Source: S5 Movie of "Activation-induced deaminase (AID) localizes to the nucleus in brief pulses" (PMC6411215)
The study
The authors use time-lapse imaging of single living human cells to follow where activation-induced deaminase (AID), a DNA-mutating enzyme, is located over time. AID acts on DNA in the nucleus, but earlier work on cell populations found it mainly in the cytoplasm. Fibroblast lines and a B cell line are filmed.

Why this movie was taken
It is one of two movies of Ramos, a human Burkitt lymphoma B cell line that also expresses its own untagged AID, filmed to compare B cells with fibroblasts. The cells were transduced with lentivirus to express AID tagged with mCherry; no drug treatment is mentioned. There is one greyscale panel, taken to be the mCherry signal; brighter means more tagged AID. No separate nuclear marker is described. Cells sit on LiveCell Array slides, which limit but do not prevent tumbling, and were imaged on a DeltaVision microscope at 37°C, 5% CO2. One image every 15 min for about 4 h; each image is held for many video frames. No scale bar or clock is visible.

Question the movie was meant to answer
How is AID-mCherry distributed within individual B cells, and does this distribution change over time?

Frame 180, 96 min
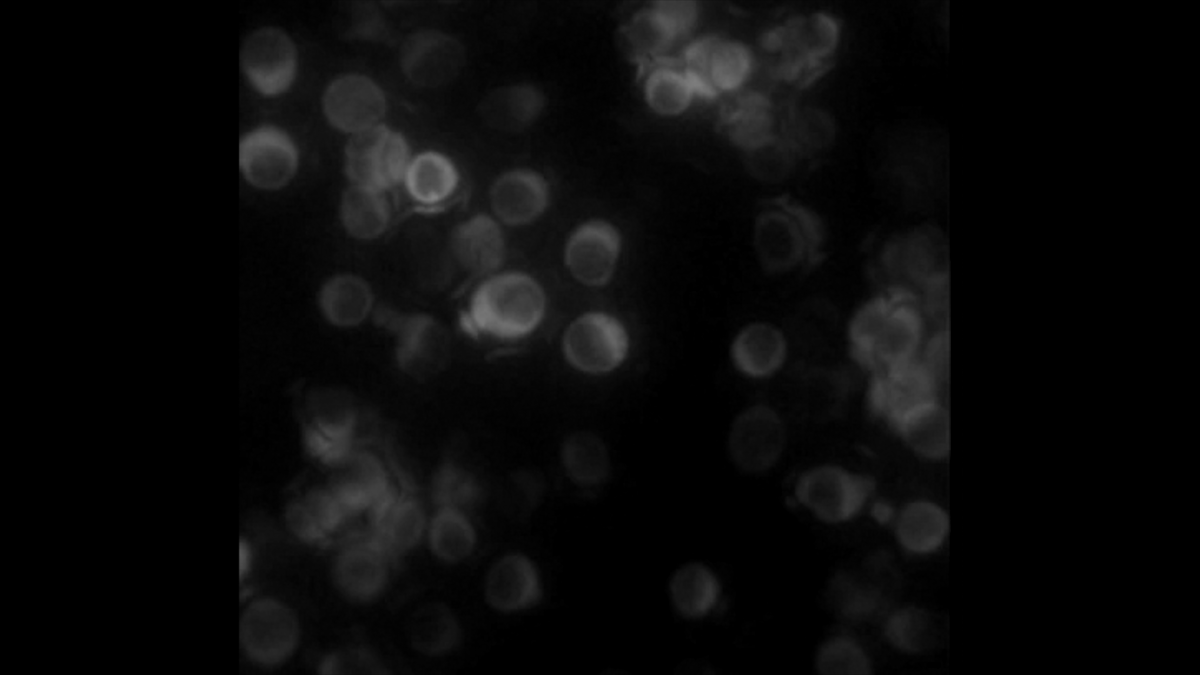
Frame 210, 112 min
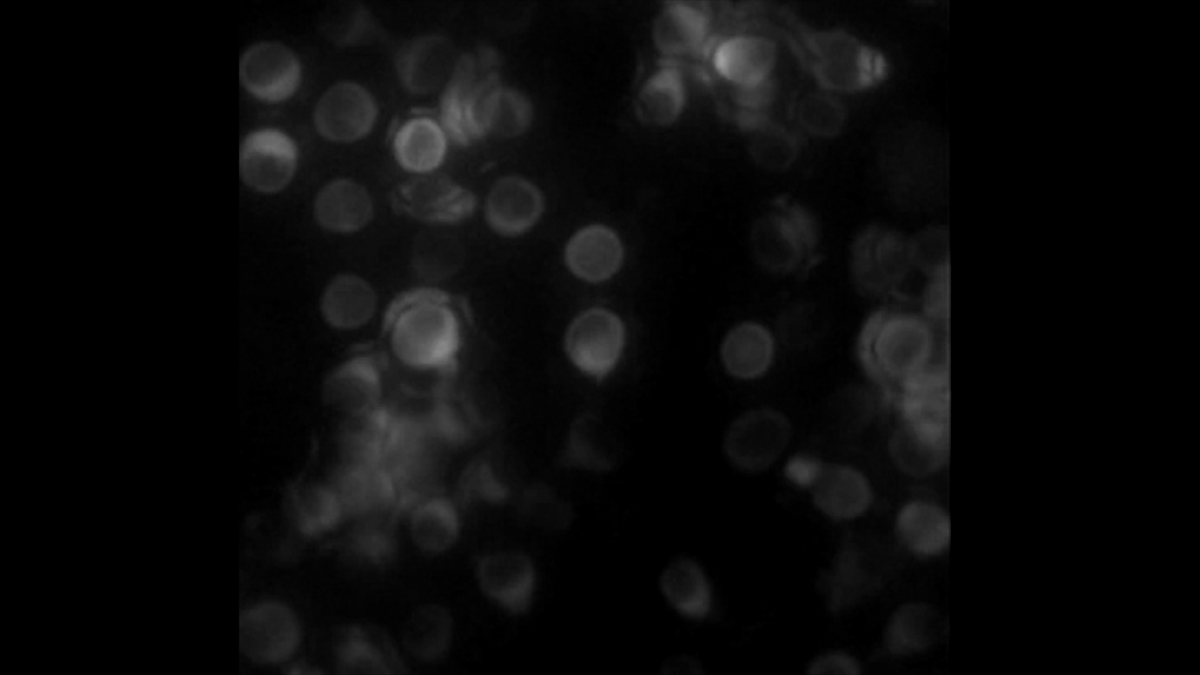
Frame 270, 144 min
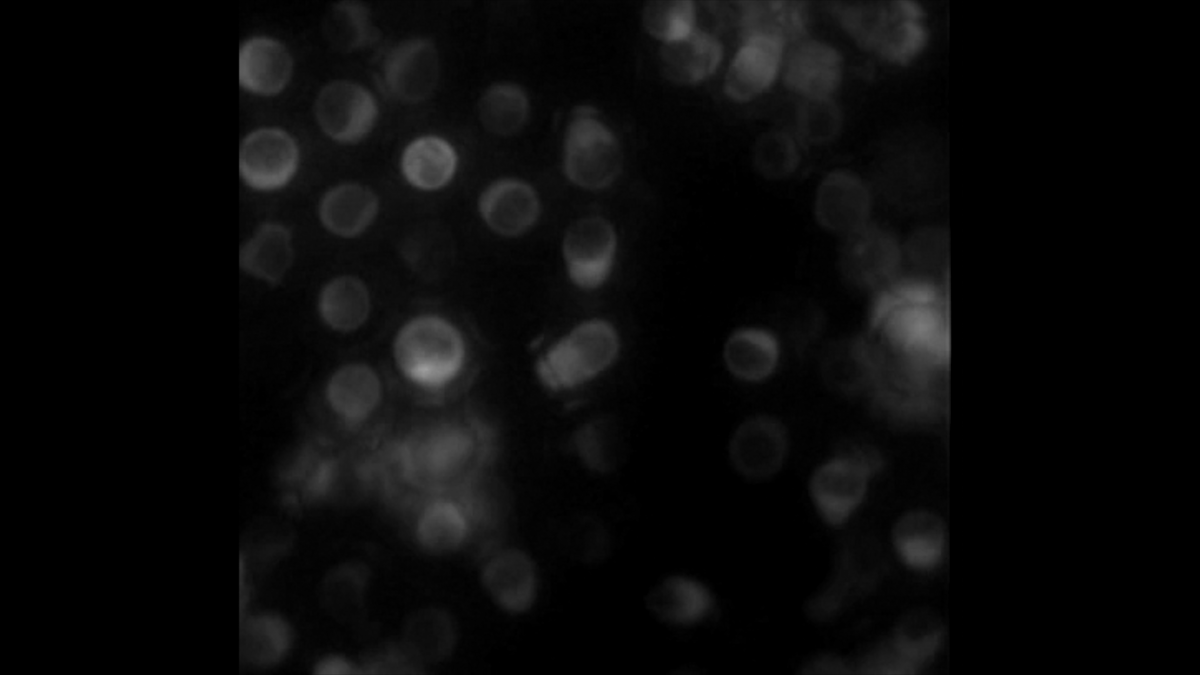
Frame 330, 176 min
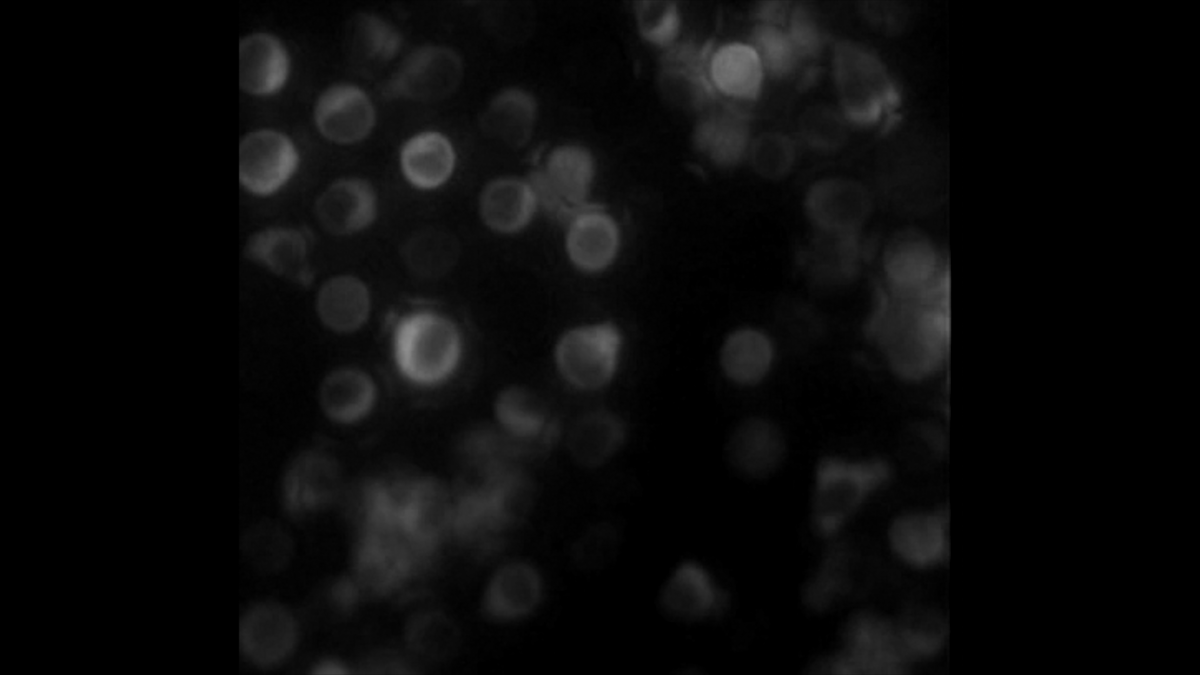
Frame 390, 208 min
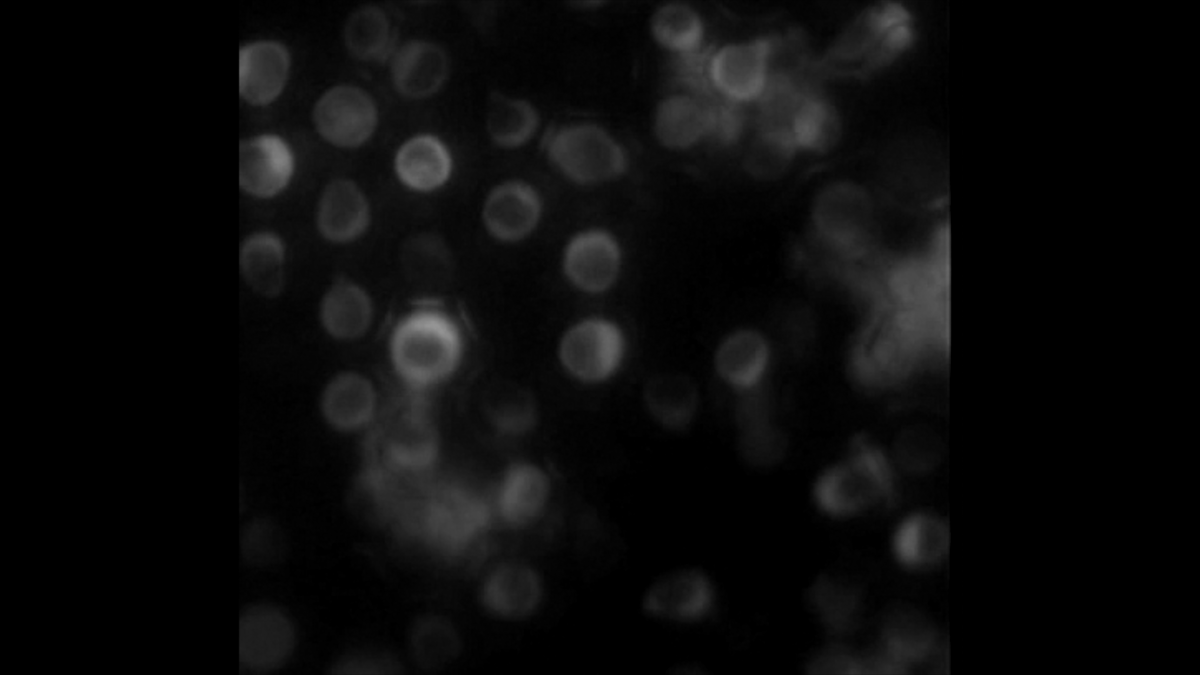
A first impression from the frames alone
Even phases look too flat and too wide for rolling of a round, AID-free nucleus alone. Seen: the neighbour (112, 208-240 min) and the large cell (192 min) become nearly even discs. By eye their outlines are no smaller than in capped or ringed images. Inference: my notes treated a cap rolling above or below the nucleus as equivalent to nuclear entry. In a roughly spherical cell with a round AID-free nucleus, the light path through the nucleus stays short of cytoplasm from every viewing direction, so an end-on view should give a shallower ring, not an even disc. Rolling could give an even disc if the cell is elongated along the viewing axis, but its outline should then look narrower. A flat, indented nucleus or strong defocus could also do it. A flat disc, as opposed to a centre-bright dome, would also suggest that nuclear AID only approaches the cytoplasmic level. This favours partial nuclear entry more than my earlier notes did, without proving it.

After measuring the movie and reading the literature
Turning cells explain many, not all, even discs
When tumbling B cells briefly look evenly bright, as if AID had entered the nucleus, turning of a cell with a slightly flattened, AID-poor nucleus fits most images better than nuclear entry in a cell that has not turned (18 of 21), but once the imported cell may also tilt the score is 13 of 21, and three images favour entry.

The decisive test, a nuclear marker with z-stacks, does not exist for these Ramos cells, so what follows is what the images allow.

AID is mostly cytoplasmic, and in these cells much of the cytoplasm forms a cap beside a large nucleus. When the cap vanishes and the cell becomes an even disc, either AID has entered the nucleus or the cell has turned so that the cap lies above or below it. The first reader argued that turning cannot give so flat and wide a disc.

The discs are real: in three cells the darkest-to-brightest ratio rises from about 0.3-0.5 to about 0.7. Some are centre-bright, not flat. Width is mixed. Cells C and A keep their radius; pooled over 16 cells, the long axis of the nine most even images is about 5% shorter, but the aspect ratio does not change significantly.

The geometric argument is right for a perfectly round, AID-free nucleus, but only there. In a forward model, a faint nuclear signal or modest flattening gives a cap from the side and an even disc from the end, without any movement of AID. A faint apparent signal is plausible: the same laboratory reported N/C 0.80 in an untreated Ramos example and corrected nuclear signals for cytoplasm.

I then fitted each cell's capped images and predicted its even ones. Over 21 even images in 11 cells from both Ramos movies, turning beat import in an unturned cell in 18. Against import in a cell that may also tilt, turning won 13. With a nucleus forced to be round it won 12 and 5. So the result depends on a flattening that is inferred, not seen.

Three images favour import. One is the cell the authors themselves arrow in S4, at 120 min; another is cell C at 165 min. The S4 cell is also narrower at that moment, which points the other way, and its model rests on five images. The authors' arrowed S5 event at 105 min fits turning better, and in that panel of S2 Fig an unarrowed neighbour is equally even. Methods admit tumbling.

Conclusion: even discs confirmed. The reader's geometry holds only for its special case. Turning is sufficient for many even images and the better account of most (about 0.65), so evenness and width alone do not show nuclear entry here. Real entry in at least one image remains open (about 0.3). HT1080 pulses were not measured and are not challenged.

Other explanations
NUCLEAR ENTRY WITHOUT ROLLING, as the general cause (about 0.07). For: best in 3 of 21 even images; pulses are reported in attached HT1080 cells, partly with a nuclear marker. Against: worse than rolling in 18 of 21; capped images swing by a median 84 degrees over 30 min, so cells turn.

ENTRY PLUS TILT, as the general cause (about 0.15); real entry in at least one even image (about 0.3). For: as good as rolling or better in 8 of 21; S4 arrowed cell 120 min (10.1 v 7.9%), C k11 (11.0 v 9.1%). Against: rolling, with no change in nuclear level, still wins 13 of 21, although this rival has concentration as well as tilt free. In the S4 cell, the narrower outline at 120 min is what the reader named as a sign of rolling, and only 5 images trained its model.

DEFOCUS ALONE (under 0.1). Edges 7% softer overall, but 0.086 v 0.116 in the S4 arrowed cell at 120 min; other cells stay capped in the same images.

MITOSIS (under 0.03). S1 Fig shows AID throughout dividing HT1080 cells; here cells regain ring or cap in 15-30 min without dividing.

CAP REDISTRIBUTION IN CYTOPLASM (about 0.05). Not tested.

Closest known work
NEAREST: PMC6411215 (source, opened): same cells and images, called nuclear pulses; tumbling admitted, not tested.

PMC4565580 (Le and Maizels 2015, passages opened): Ramos AID-mCherry populations with DAPI; an untreated example has N/C 0.80, and nuclear signals are corrected for cytoplasmic contribution (S14 Fig legend). Same: 2D nuclear signal includes cytoplasm. Differs: no time lapse, no turning.

PMC11536124 (passages opened): rotating suspension cells for tomography; 2D views misstate lymphocyte nuclear shape. Differs: no nuclear-entry claim.

Left as new: only the held-out comparison of turning and import in these two movies. Searches 18, 19, 22, 23 and 28 found no such test for AID.

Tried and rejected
- Held-out test on S5 cells A-C alone: rolling better in 11 of 12 even images, one tie, but only against unrolled import. Rerun with other cells, S4 and tilted import, which weakened it.
- In-sample joint fits: rigid 10.9/11.8/12.8% for C/B/A v 11.6/13.0/13.4% for unrolled import; gap too small.
- Round nucleus, in-sample, rolling v unrolled import: C 12.3 v 12.4%, B 12.6 v 13.7%, A 14.2 v 14.3%.
- Cap-angle change: 99 degrees (n=7) v 84 (n=40), p=0.42; uninformative.
- Contaminated outlines (B k9, k11, k12; C k13; A k7, k8, k13) left out of fits.
- Checks and the end of 20 crashed; redone in 4 and 26.

